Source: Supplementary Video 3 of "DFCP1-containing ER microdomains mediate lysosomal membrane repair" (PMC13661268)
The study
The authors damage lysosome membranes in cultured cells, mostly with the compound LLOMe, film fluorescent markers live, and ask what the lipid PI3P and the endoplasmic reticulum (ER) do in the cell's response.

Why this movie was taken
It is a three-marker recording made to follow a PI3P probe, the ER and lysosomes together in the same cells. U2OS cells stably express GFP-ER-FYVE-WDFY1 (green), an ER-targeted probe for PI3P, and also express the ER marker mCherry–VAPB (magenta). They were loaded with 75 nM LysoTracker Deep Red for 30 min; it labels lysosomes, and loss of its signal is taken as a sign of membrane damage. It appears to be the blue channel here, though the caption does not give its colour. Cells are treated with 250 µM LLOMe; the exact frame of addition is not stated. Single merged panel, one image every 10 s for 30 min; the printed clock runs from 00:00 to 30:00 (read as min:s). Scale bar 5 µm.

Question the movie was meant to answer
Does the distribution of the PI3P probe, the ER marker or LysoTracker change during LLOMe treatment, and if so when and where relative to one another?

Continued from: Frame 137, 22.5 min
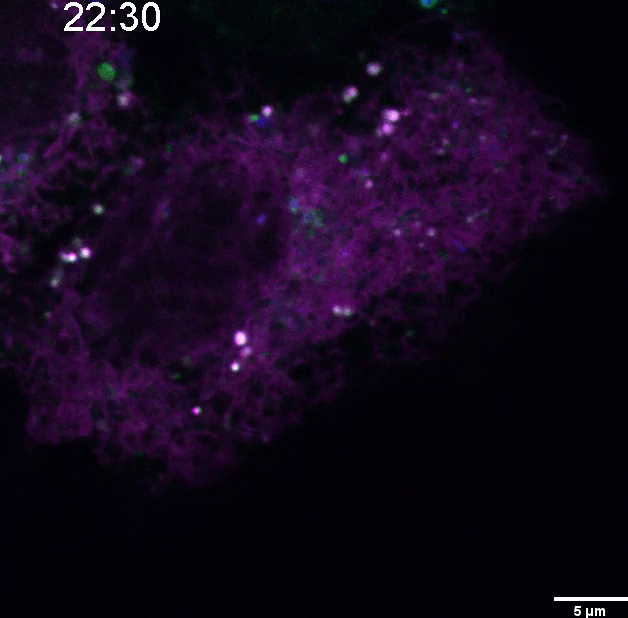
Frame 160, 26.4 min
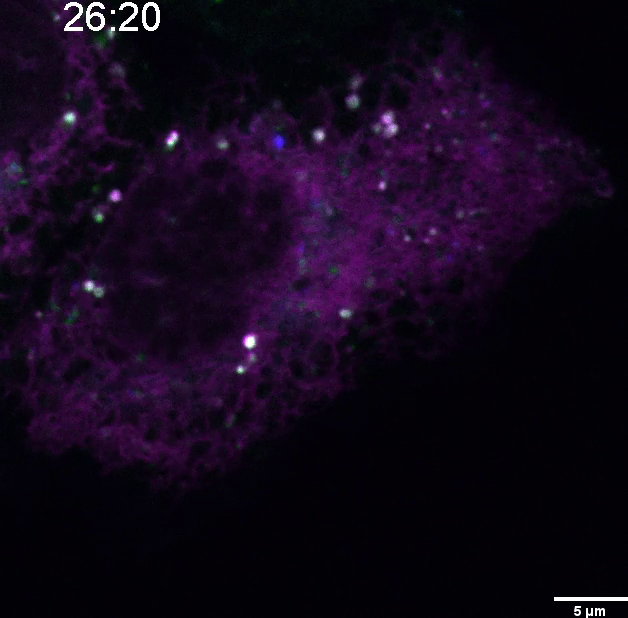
Lysosomes continue to gain GFP about 24 clock minutes after the drug card. The large body at the lower nuclear edge, hardly moving, shifts from mCherry-dominated to balanced with GFP by about 24:00, and GFP exceeds mCherry in the display by 25:40 while its mCherry stays roughly constant. The neighbouring cell's nearly stationary body reaches its highest GFP at 25:20, about sixteen minutes after its LysoTracker vanished. So long a rise after dye loss is easier to explain by PI3P-probe accumulation than by a simple recovery of lumenal GFP as acidity falls, although slow alkalinisation is not excluded; the signal still fills bodies without resolvable rims. Little LysoTracker remains in these pale bodies.

The LysoTracker-rich body near the upper nuclear edge fades from 23:50, but a strong one lies close by at 26:20. If it is the same organelle, focus caused the dimming. Some acidity survives.

The neighbour's rounded probe-rich body becomes curved and elongated by 24:20 and a round one is seen nearby at 25:30; a deformable endosome or PI3P-rich ER domain fits better than a rigid swollen vesicle. Traffic along the nuclear edge continues, and ER loops widen near the lower margin.

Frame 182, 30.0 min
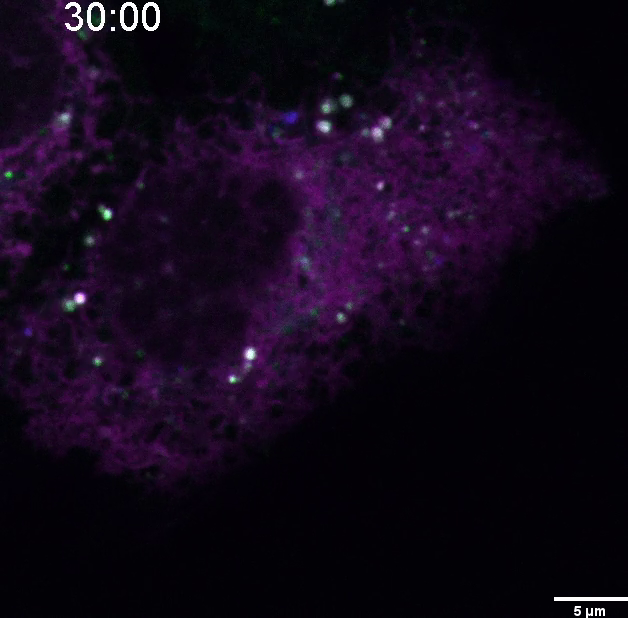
The lysosomes end the movie almost entirely without LysoTracker and with GFP beside mCherry in most bodies; only about two strongly LysoTracker-labelled bodies remain. On the nuclear side facing the neighbouring cell, a pale body in place by 27:00 becomes GFP-weighted by 28:10 and stays so while hardly moving. Its GFP forms an off-centre cap at times, which would fit PI3P-rich ER touching the lysosome, but slight motion between channels or lumenal GFP recovering from acid remains possible.

The LysoTracker-rich body near the upper nuclear edge dims around 28:10 and is stronger again at 30:00, so focus explains the dip. It still lacks the mCherry and GFP of the damaged lysosomes around it. Transport continues too: a bright mCherry-rich body appears along the nuclear edge by 28:10 and meets GFP-rich ones, and pale bodies cluster near the upper edge.

The ER stays a continuous mesh, and mCherry on lysosomes has fallen to about half its total peak while GFP stays high. In the neighbour's tracked lysosome, LysoTracker loss and mCherry gain came first, and most of the GFP gain followed dye loss.

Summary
Lysosomes hold acid, and LysoTracker, behind an intact membrane. LLOMe, polymerised by lumenal cathepsin C (PMC12871838), breaches it. Before the drug card (just before 02:10), about 55 LysoTracker-rich bodies were visible and mobile, and the PI3P probe marked sparse, probably endosomal spots. Within one to two minutes the first lysosome gained mCherry, and by 04:30 LysoTracker was falling more generally. Strongly labelled bodies numbered about 36 at 07:10, 25 at 09:10, 9 at 14:10 and 2 at 30:00, so proton loss became nearly complete, though lysosomes differed in timing. mCherry on lysosomes rose in absolute terms, peaking at about 10–13 min and then falling by half, while the ER mesh stayed equally bright. GFP rose slowly from about 05:00 to a high plateau late in the movie. One body above the nucleus kept strong LysoTracker and gained neither marker; some dye fading preceded the drug, but this body argues against bleaching as the main cause. Transport continued, and the cell's lower end retracted from about 15:50.

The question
Yes: all three signals change at lysosomes after LLOMe. LysoTracker disappears, VAPB-channel signal accumulates as it does so, and the PI3P probe accumulates more slowly and lasts longer. In the neighbouring cell's nearly stationary lysosome, mCherry doubled by 04:00 and trebled by 09:20, when LysoTracker was essentially gone; GFP had by then risen three- to fourfold but reached its maximum only at about 25:20. The merged display saturates on bright bodies; a companion movie of this study with separated channels shows the same order in a single lysosome. ER gathering on damaged lysosomes, then enriching PI3P-binding probe, explains this best. In other work VAPB clusters around lysosomes after LLOMe (PMC7617826). Lumenal mCherry and de-quenched GFP are not excluded here, because signals fill bodies about 0.7 µm wide without resolvable rims. This movie has no untreated or PI3P-depleted control. In companion movies, the VPS34 inhibitor SAR405 removes the resting probe spots and coincides with loss of an LLOMe-induced probe rim on a LAMP1 lysosome, supporting PI3P as the cause of the probe signal.

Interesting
1. The ratio reverses: mCherry peaks around 10–13 min and declines while GFP keeps rising. The probe may concentrate in ER already attached, as PI3P builds up; rivals are slow lumenal pH recovery of GFP with mCherry bleaching or degradation. Confidence is high in the order, moderate in the cause. Test with bafilomycin, a PI3P-binding mutant probe and added SAR405 in the VAPB line.

2. One mCherry-filled lysosome was present in the row at the nuclear edge before LLOMe, and in the VAPB-dim cell acidic bodies carry probe rims at 16:40. Some overlap therefore needs no damage, perhaps lumenal mCherry (PMC3931630) and late-endosomal PI3P. I am confident of both observations, not their meaning. Test by tracking single organelles with LAMP1, a galectin and the probe, across VAPB expression levels.

3. The cell's lower end retracts by roughly 10 µm between about 15:50 and 18:00. Lysosomal injury could promote contraction or adhesion loss, but ordinary tail retraction is as likely. The movement is clear; causality is unknown. Compare vehicle-treated cells, cathepsin C inhibition, and ROCK inhibition with an adhesion marker.

